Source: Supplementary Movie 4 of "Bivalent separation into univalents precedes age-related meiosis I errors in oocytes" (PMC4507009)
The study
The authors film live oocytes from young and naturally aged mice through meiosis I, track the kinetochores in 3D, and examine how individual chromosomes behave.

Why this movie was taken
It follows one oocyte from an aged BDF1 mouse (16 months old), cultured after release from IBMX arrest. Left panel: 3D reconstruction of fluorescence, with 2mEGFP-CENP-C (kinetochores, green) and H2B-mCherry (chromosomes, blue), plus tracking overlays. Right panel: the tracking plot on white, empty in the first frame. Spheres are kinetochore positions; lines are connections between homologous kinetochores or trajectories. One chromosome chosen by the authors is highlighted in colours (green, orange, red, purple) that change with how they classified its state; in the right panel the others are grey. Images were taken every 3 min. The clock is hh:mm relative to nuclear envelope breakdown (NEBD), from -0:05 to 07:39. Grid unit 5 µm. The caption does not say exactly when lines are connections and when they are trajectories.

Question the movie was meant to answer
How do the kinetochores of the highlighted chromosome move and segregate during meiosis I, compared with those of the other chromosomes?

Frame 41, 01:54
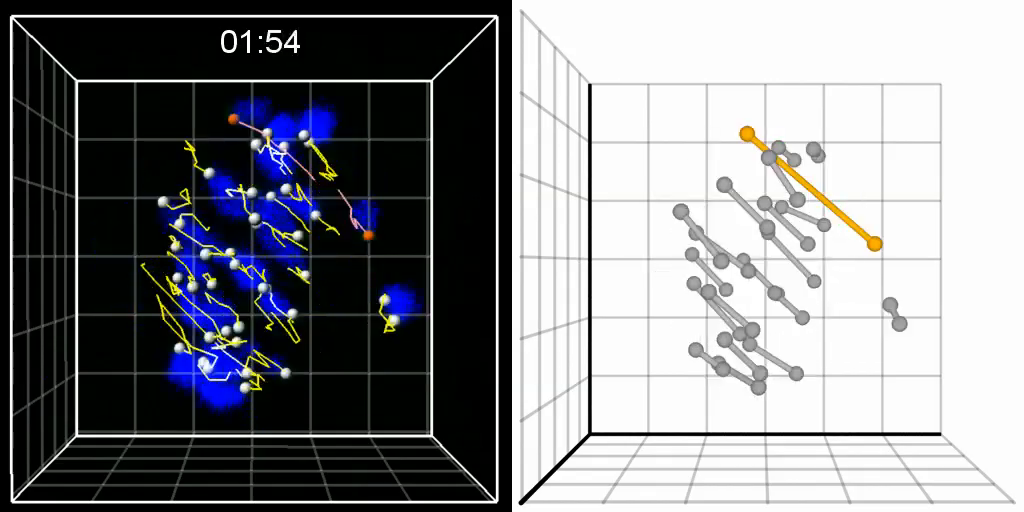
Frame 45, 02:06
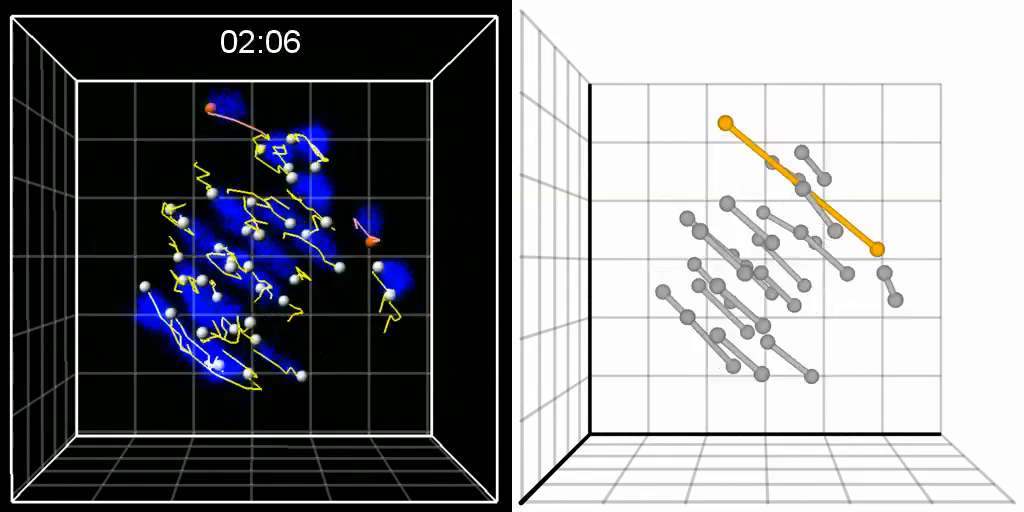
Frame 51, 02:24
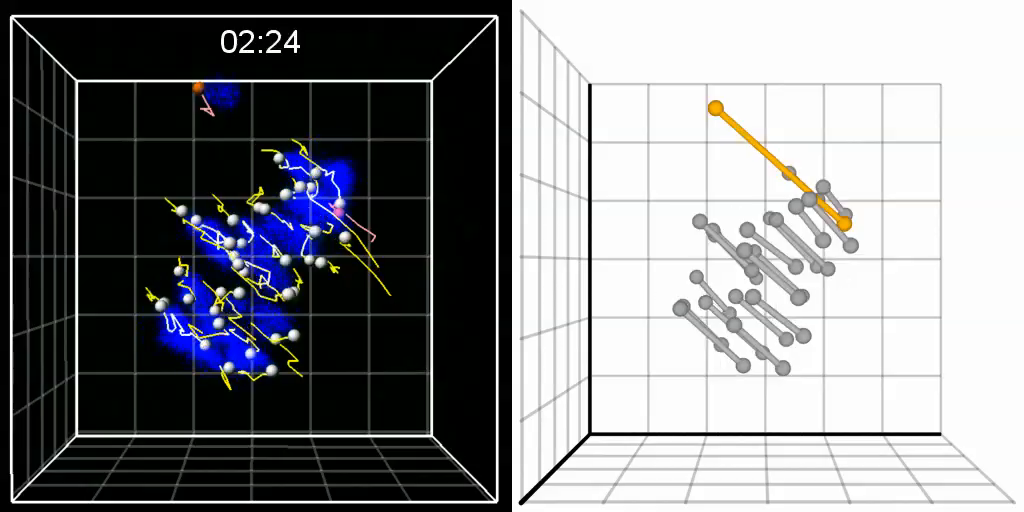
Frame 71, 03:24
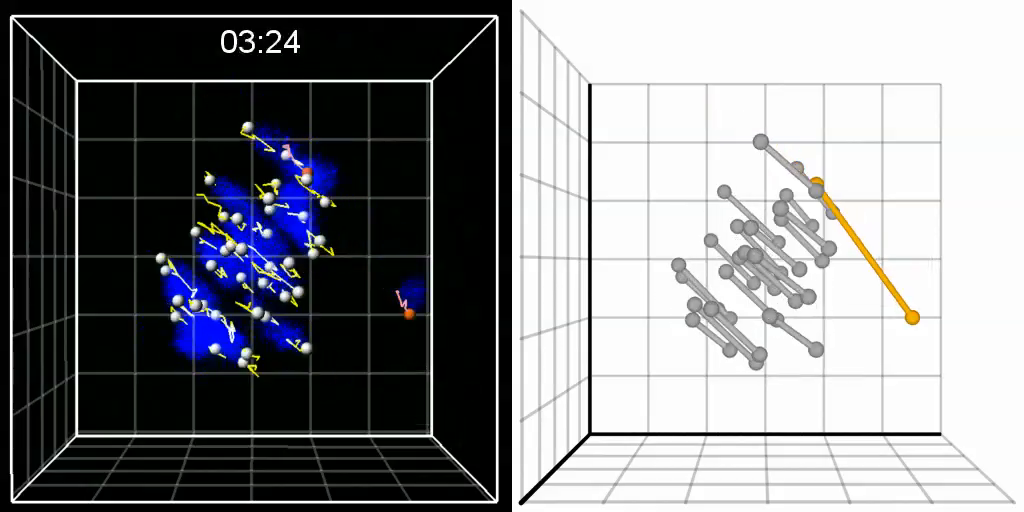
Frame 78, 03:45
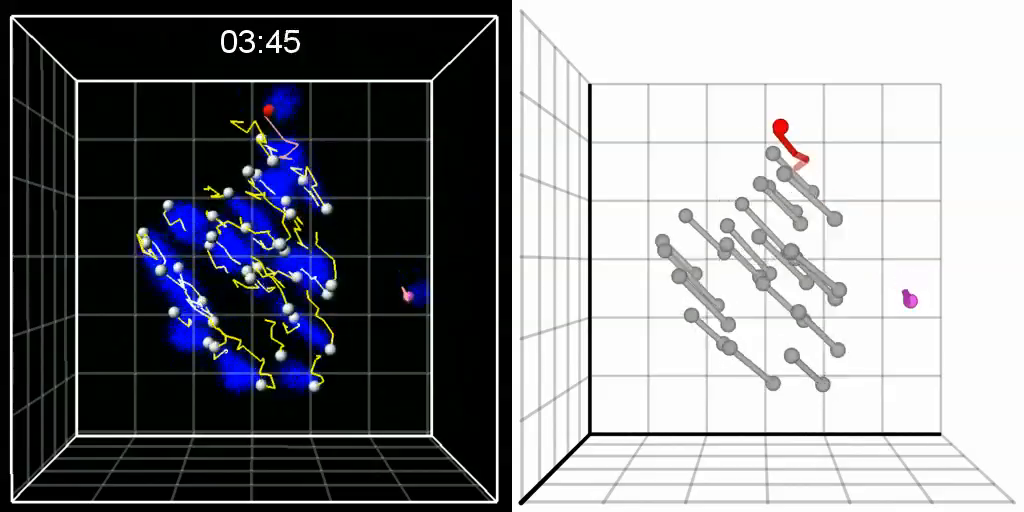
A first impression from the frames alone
Homologues 12-17 µm apart behave as if joined by an unseen elastic connection for nearly two hours. Seen: by 01:54 the two H2B masses look separate, yet until 03:39 the kinetochores stay in the same axial order, and when one shifts toward a pole (02:24-02:45) the other follows (by 02:54-03:00). The separation then jumps to over 18 µm between 03:39 and 03:42. Inference: a chromatin thread, perhaps the arm distal to a crossover, may persist below H2B detection, so homologue loss would be a two-step failure and counting by chromatin appearance would date it too early. Independent attachment to opposite poles could also give a similar spacing.

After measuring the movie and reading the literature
Far-apart partner chromosomes move together before final separation
In one egg cell from an old mouse, two partner chromosomes pulled about 15 µm apart still travelled back and forth together for nearly two hours before they suddenly came loose, which fits a hidden link that the authors had already proposed.

What could not be shown comes first. No file here can test directly for a link: that needs cutting the gap or staining for fine DNA threads. My positive control, intact bivalents, failed because they hardly move. The proposed delay between leader and follower was not found. The steady spacing did not repeat in the one comparable movie (0 of 1).

What is seen, in 1 of 1 pair tracked at length: in this aged oocyte two homologues are pulled so far apart that their chromatin looks like two bodies. From 01:54 to 03:39 their separation was 14.7±1.3 µm while each kinetochore ranged over about 11.5 µm along the spindle. Their positions correlated at r=0.92, and separation variance was only 8% of the summed variance of the two tracks. Drift does not explain it: without centroid subtraction the ratio is also 8%. In windows of equal length the same kinetochores gave 44-100% after release, and well-tracked Sycp3-/- univalents over 100%. At 03:42 the distance jumped from 14.9 to 18.5 µm, and within minutes one homologue crossed the spindle.

Several measurements weaken this. The correlation rests on about two slow shared excursions. At 12 and 18 frames the ratio overlaps with released homologues. Steps over 6 min give p=0.08. The final jump is almost all one homologue's, not a two-sided recoil.

A residual link is the best explanation for this one oocyte, at about 65%. It is inferred. Two already separate univalents, each held by its own pole, remain the main rival (28%), because the control univalents shuttle and never test that state. Elasticity and a chromatin thread are untested: the gap has no H2B signal late in the phase, but clipped video cannot exclude a faint thread.

Other cases differ. In Movie 2 the pair stretched to about 34 µm. By eye, Supp Fig 3a, h and i show homologues drifting apart before release, while 3c is partly parallel. Released univalents in Supp Fig 3b and j can keep a low axis angle, so the paper's angle criterion alone is weak evidence.

The source paper already has the core: no H2B signal in the gap, homologues possibly still functionally connected, then sudden independent oscillation. Fig 2b-e plots this oocyte. Supp Figs 4 and 5 show the univalent comparison and a CD-1 case. What is left as new is a co-movement ratio for one pair. Thread-like links are known in Drosophila oocytes, and gapped or dissociated bivalents in human oocytes.

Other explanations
Shares sum to 100% with the 65% above.
1. Already separate univalents, each held by its own pole and sharing spindle or cortical forces (28%). For: released univalents can also lie at opposite poles with a low axis angle (Supp Fig 3b, j), so the authors' angle criterion is weak. Against: no 36-frame control window reaches 0.08; but the controls shuttle, so a stably held univalent pair was never tested.
2. Chance from two slow excursions (5%). Against: level p=0.009, detrended 0 of 4,000; but post hoc, and 6-min steps give p=0.08.
3. Drift or centroid error (1%). Against: raw and corrected ratios agree; centroid s.d. 0.26 µm.
4. Tracking or identity error (1%). Against: separate H2B masses with their kinetochores are followed continuously.

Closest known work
PMC4507009 (source, opened; nearest): same chromosome, same two-stage sequence, same idea of a persisting functional link. Left as new: only a co-movement ratio for one pair.
PMC4755749 (opened, passages): human oocytes, weakly associated bivalents with gaps and dissociated univalents increasing with age; no co-movement of stretched homologues in the passages read.
PMC2615114 (opened, passages): Drosophila oocytes, DNA threads connect moving achiasmate homologues; same idea, different organism and non-crossover chromosomes.
PMC7405647, PMC10435969 (abstracts in search only, not opened): elastic tethers between separating anaphase chromosomes in crane-fly spermatocytes.

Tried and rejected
Intact-bivalent positive control by automatic linking: failed (three 9-frame pairs, ratio 0.93-0.94; bivalents hardly move, tracks short), so the ratio's sensitivity to a known link is unproven. Short-window ratios overlap with released homologues. Delayed following: no consistent lag. 6-min step correlation: p=0.08. Repeat in Movie 2: no long steady spacing. First right-panel detector: corrupted by frame-edge pixels, replaced by left-panel spheres. H2B thread profile: no signal late in the phase, but display clipping prevents a firm negative. Searches for ultrafine threads or stretched-bivalent linkage in aged mouse oocytes: nothing closer seen.

